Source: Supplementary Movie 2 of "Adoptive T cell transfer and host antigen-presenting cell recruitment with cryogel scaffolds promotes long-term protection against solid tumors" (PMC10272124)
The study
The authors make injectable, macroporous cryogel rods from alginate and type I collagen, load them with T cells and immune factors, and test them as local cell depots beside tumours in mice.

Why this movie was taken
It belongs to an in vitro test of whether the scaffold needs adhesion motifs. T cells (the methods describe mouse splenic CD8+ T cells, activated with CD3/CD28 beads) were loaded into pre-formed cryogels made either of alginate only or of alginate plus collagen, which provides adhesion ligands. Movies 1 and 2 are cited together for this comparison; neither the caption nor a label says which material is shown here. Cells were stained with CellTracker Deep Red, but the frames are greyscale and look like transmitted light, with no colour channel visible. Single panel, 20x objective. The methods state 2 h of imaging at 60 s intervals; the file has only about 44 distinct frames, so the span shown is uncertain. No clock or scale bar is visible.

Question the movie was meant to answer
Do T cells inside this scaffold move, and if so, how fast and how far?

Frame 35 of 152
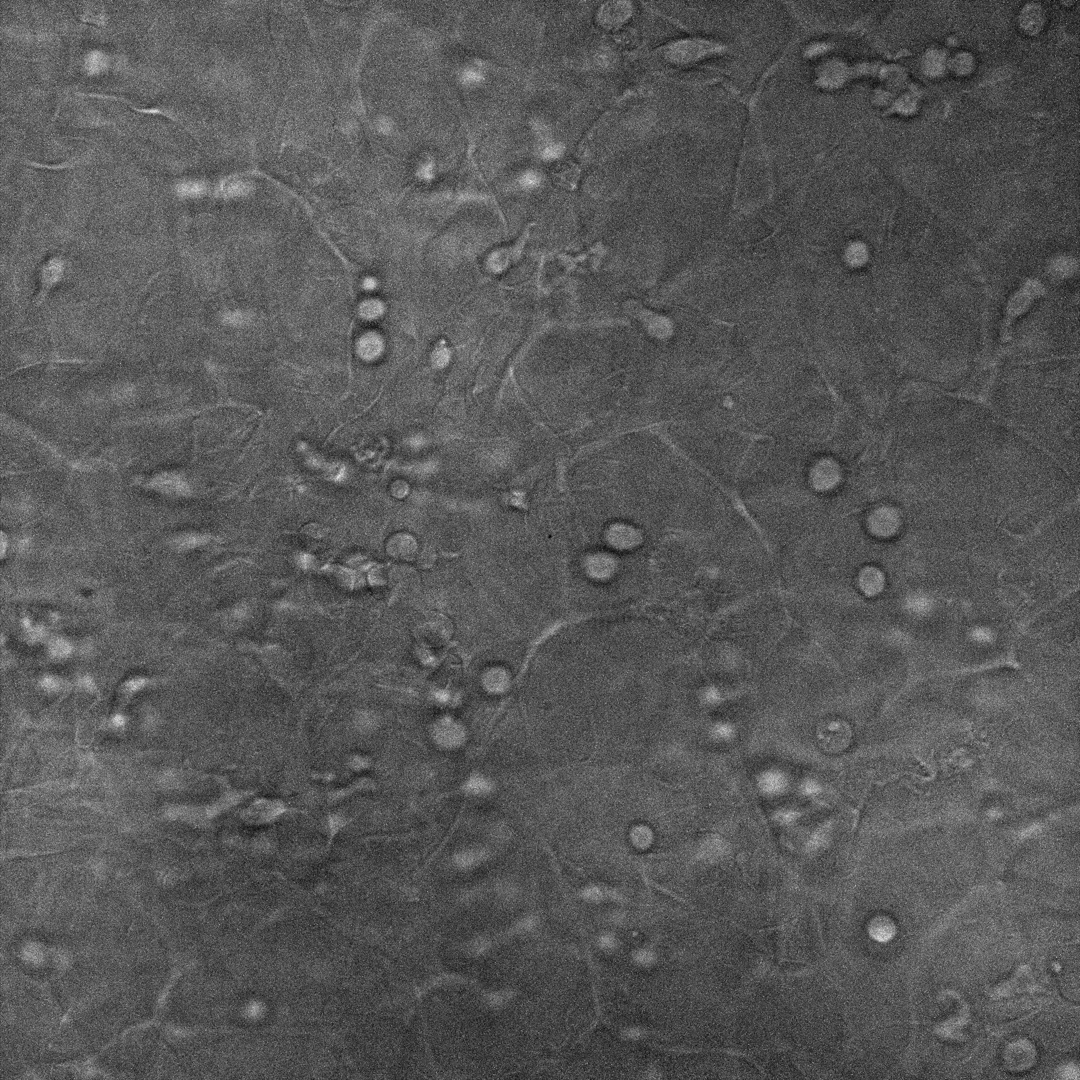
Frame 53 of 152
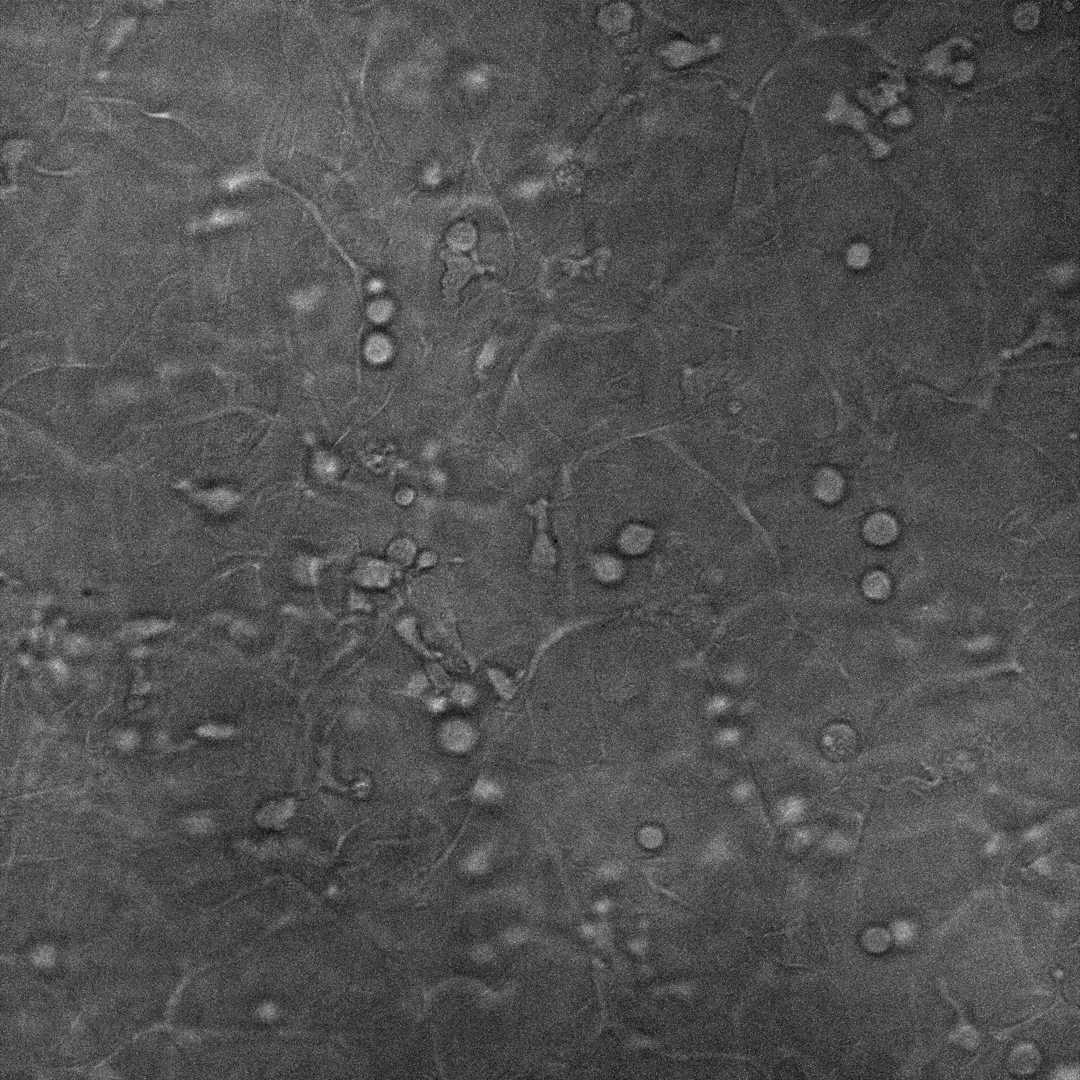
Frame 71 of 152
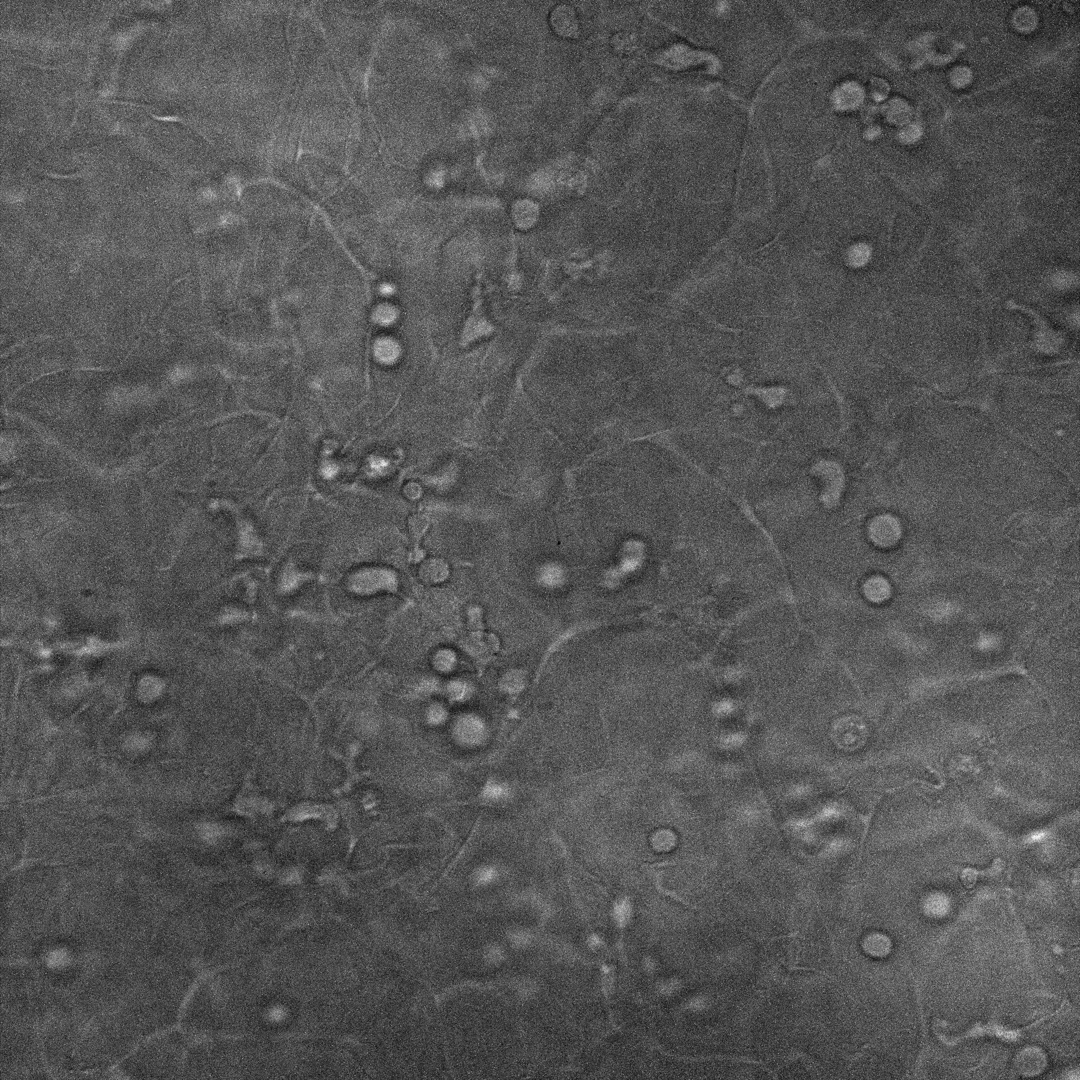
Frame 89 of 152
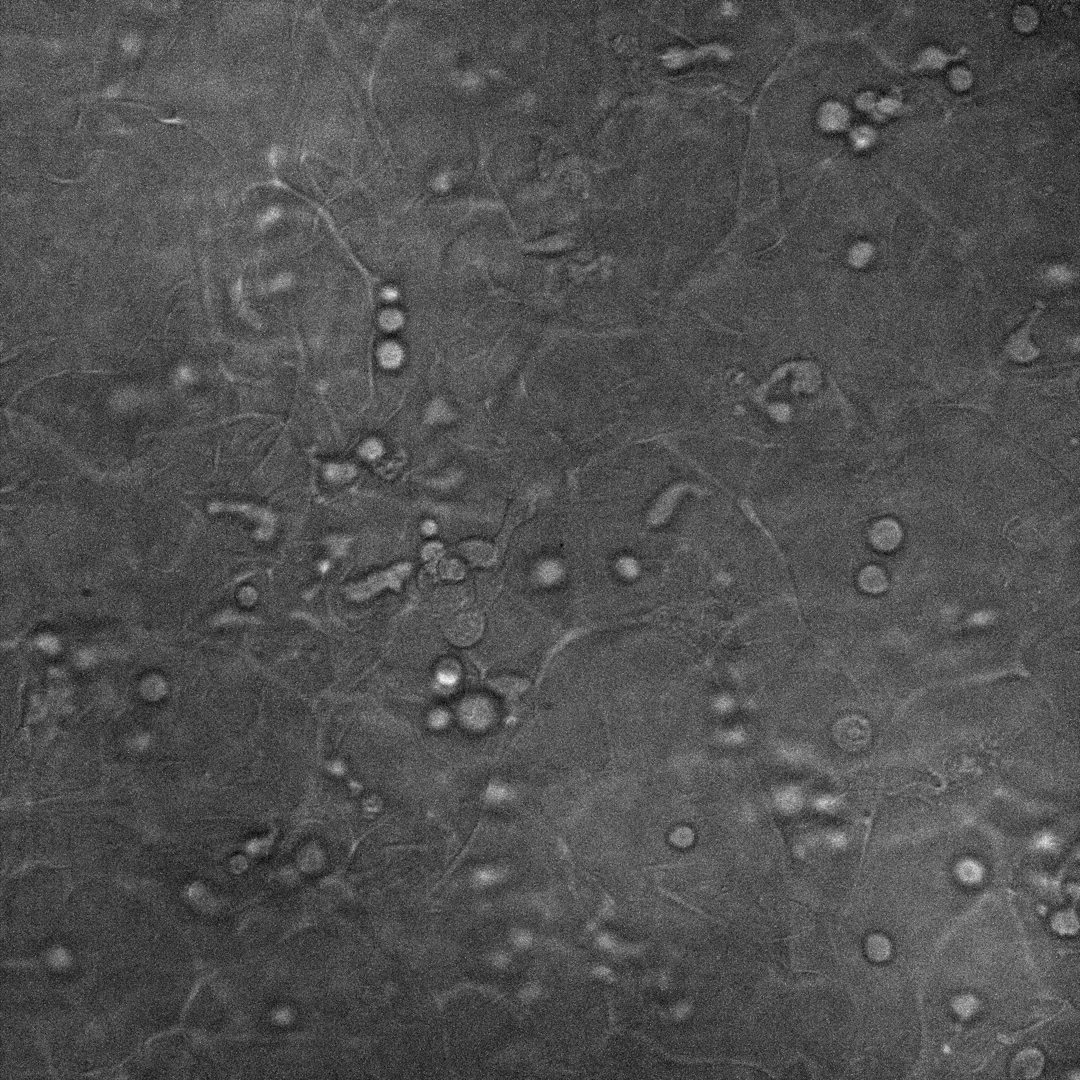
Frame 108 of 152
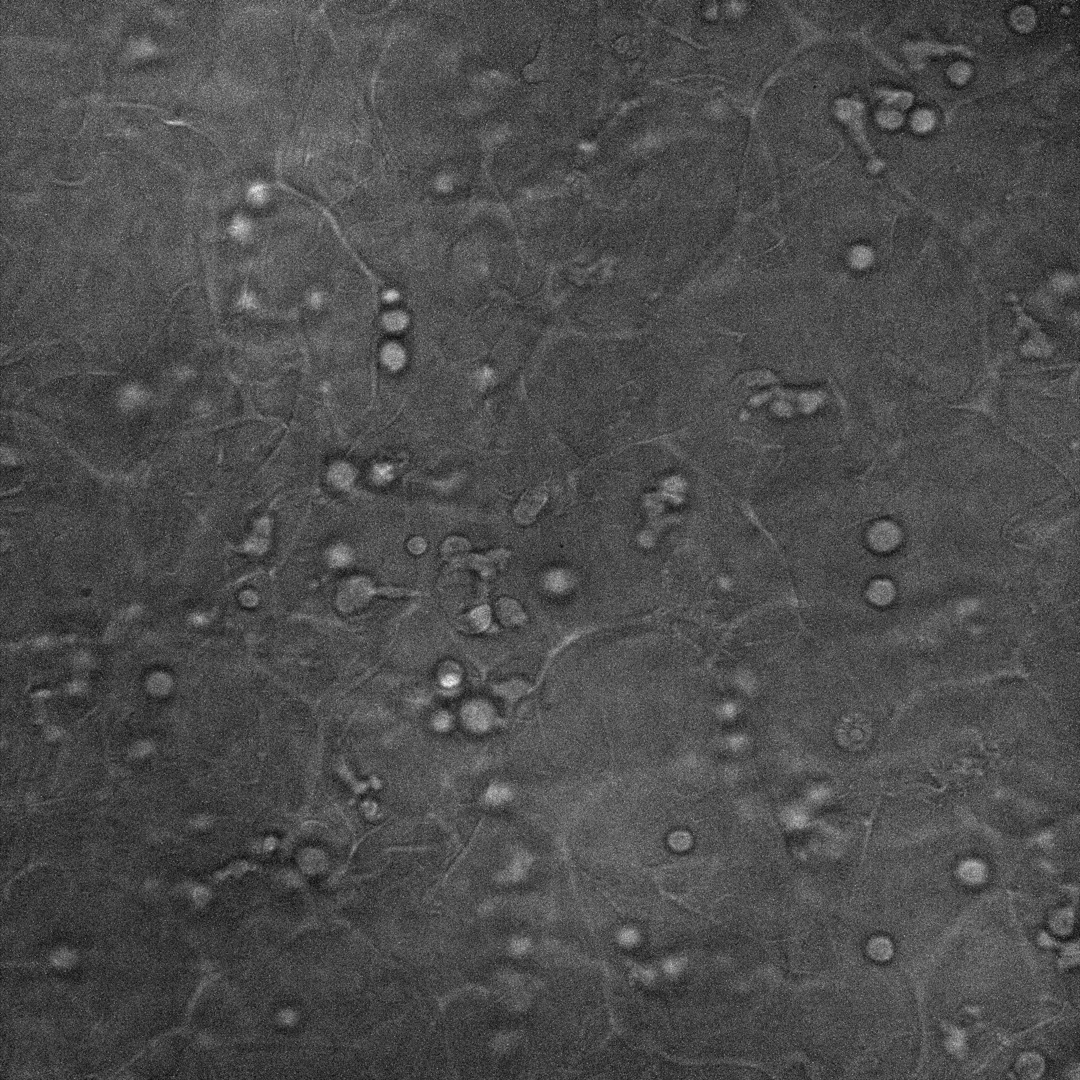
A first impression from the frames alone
A branched cell probes beside one small sphere for most of the recording without leaving it. Seen: a small dark-rimmed sphere, clearly smaller than the round T cells, appears near the wall by frame 23. From about frame 34 a cell stays next to it and passes through Y, L, X, dumbbell and multi-lobed shapes, then is rounded beside it at 128-129. Other active cells shift position far more. Inference: this could be a sustained contact with a leftover activation bead, an apoptotic body or a small dead cell, or simply a cell trapped at the junction. Established: the T cells were activated with CD3/CD28 beads, and T-cell receptor engagement can arrest migrating T cells. The notes do not describe this pair as a stable contact.

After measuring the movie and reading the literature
Branched T cell lingers beside a small sphere
In a gel scaffold, one T cell keeps changing shape close beside a small round body for 33 of the movie's 43 distinct images, but this is a single pair, contact comes and goes, and the movie cannot show whether the round body is what keeps it there.

This is one pair in one movie, and the tests that would decide its cause (the deep-red channel, a z-stack, a scale bar, and sphere-free junctions as controls) are missing. Within that limit the observation is real. After removing repeats and the replayed ending, 43 distinct images remain. A small sphere appears at about file frame 20, a cell arrives two images later, and a cell is then beside it in 33 of 33 images. Its centre travels about 231 pixels but ends 23 from its start, and the Y, L, X, dumbbell, lobed and round shapes are as described.

"Without leaving" is true of proximity only. The edge gap is 10 pixels or less in 16 of 33 images and 16 or more in 6. The sphere shifts by about 20 pixels around the time a process reaches it, and later stays put. That the cell moved it is inference from one coincidence. An earlier shift depends on following the sphere through two ambiguous images.

The sphere's identity is open. Its rim is about 0.7-0.75 of the usual T cell's and it looks two-lobed, which leans towards a small or dying lymphocyte or a fragment. A second size measure overlaps with T cells, and texture did not discriminate. A leftover activation bead is not excluded: the motility method does not mention bead removal, although other sections do.

Does the sphere hold the cell? Of 12 non-round candidates picked at one image, 3 stayed within about 50 pixels, 3 left and 6 could not be scored. Lingering is therefore not unique to this pair. But all 3 stayers also had some round neighbour for part of the time, so the control that would clear the sphere was not obtained, and the rule-based sample missed the cell under study. The one other movie gave no clear example in a limited, blurrier view.

The paper compares speeds and track lengths; its tracks show tight knots in both materials, none attributable to this pair. The nearest known result is that T cells stimulated through their receptor stop, lose polarity and make protrusions that collapse and re-form, even after the stimulus is gone (PMC2928276). What is left as new is only the 3D cryogel setting and one pair with an unidentified sphere.

Conclusion: a well-described event, probably (about 50%) an activated T cell in a confined, unpolarised state that intermittently touches a small neighbour; trapping about 20%, bead-driven arrest about 15%.

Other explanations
1) Trapping at the wall junction, sphere irrelevant: about 20%. FOR: 3 of 6 scoreable cells dwell elsewhere. AGAINST: the cell's bearing from the sphere changes from lower left to upper left to above while it stays within 47 px; no sphere-free control.
2) A leftover CD3/CD28 bead arrests the cell: about 15%. FOR: anti-CD3 beads stop migrating T cells, and pre-stimulated cells make multiple protrusions that collapse and re-form (PMC2928276). Dynabeads were used; removal is stated for other assays, not in the motility paragraph. AGAINST: the rim looks large for a 4.5 um bead (established specification) if T cells are 8-10 um, and it is lobed. Neither point is decisive.
3) Adhesion between two T cells (one small): about 5% as a separate cause. FOR: activated T cells aggregate through ICAM-1/LFA-1 (PMC6143661); clusters exist in this field. No molecular test.
4) Sphere is a sister or shed fragment of this cell: about 5%. AGAINST: it appears at d6, before the cell at d8, though an identity swap at d10-d11 is not excluded.
5) Different depths or different cells in turn: about 5%. Focus and rims match and shapes run continuously, but there is no z-stack.
Frame looping, splicing and drift are excluded for d10-d42.

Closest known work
Nearest: PMC2928276 (passages opened). T cells on ICAM-1 that meet anti-CD3 beads lose polarity and stop; after CD3 pre-stimulation most have multiple protrusions that collapse as new ones form, with migration impaired for up to 2 h after the stimulus is removed. Same: a non-translocating, multi-protrusion T cell, perhaps beside a bead. Differs: 2D, identified beads, controls. Left as new: only the setting (a 3D cryogel) and one pair with an unidentified sphere.
PMC5775504 (passages opened): T cells stay for hours on cell-sized anti-CD3 spots while still motile. Differs: defined stimulus, 2D.
PMC6143661 (passages opened): activated CD8 T cells aggregate through ICAM-1/LFA-1. Differs: clusters, no pair dynamics.
PMC4011687 (passages opened): killer T cells attach to and arrest on skin cells, with transient attachments also without peptide. Differs: large targets.

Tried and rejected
Whole-field blob linking: did not recover the known cell as one long track, so not used. The d20 census: its top 12 also missed the cell under study, so it is a rough sample, not a complete count; half its entries could not be scored. Masks of checks picked up wall haze; replaced by a check. Wide-window sphere centroiding disagrees with the seeded positions at d10-d17, apparently pulled to the neighbouring cell; seeded positions were checked against panels. Texture correlation (0.42 against 0.24-0.75) does not separate live, dead or bead. Comparison tracks: the (780,400) track mixes two overlapping cells (Rg 19.5 px, 23 images); the pear-shaped cell near (365,590) is cleaner (Rg 9.3 px, 21 images), apart from one image (d36) where the mask jumped; the free-mover track was lost after 10 images. My earlier wording that other cells 'dwell equally long' was too strong and is withdrawn. Movie 1's lower activity is not interpreted, because focus and contrast differ.

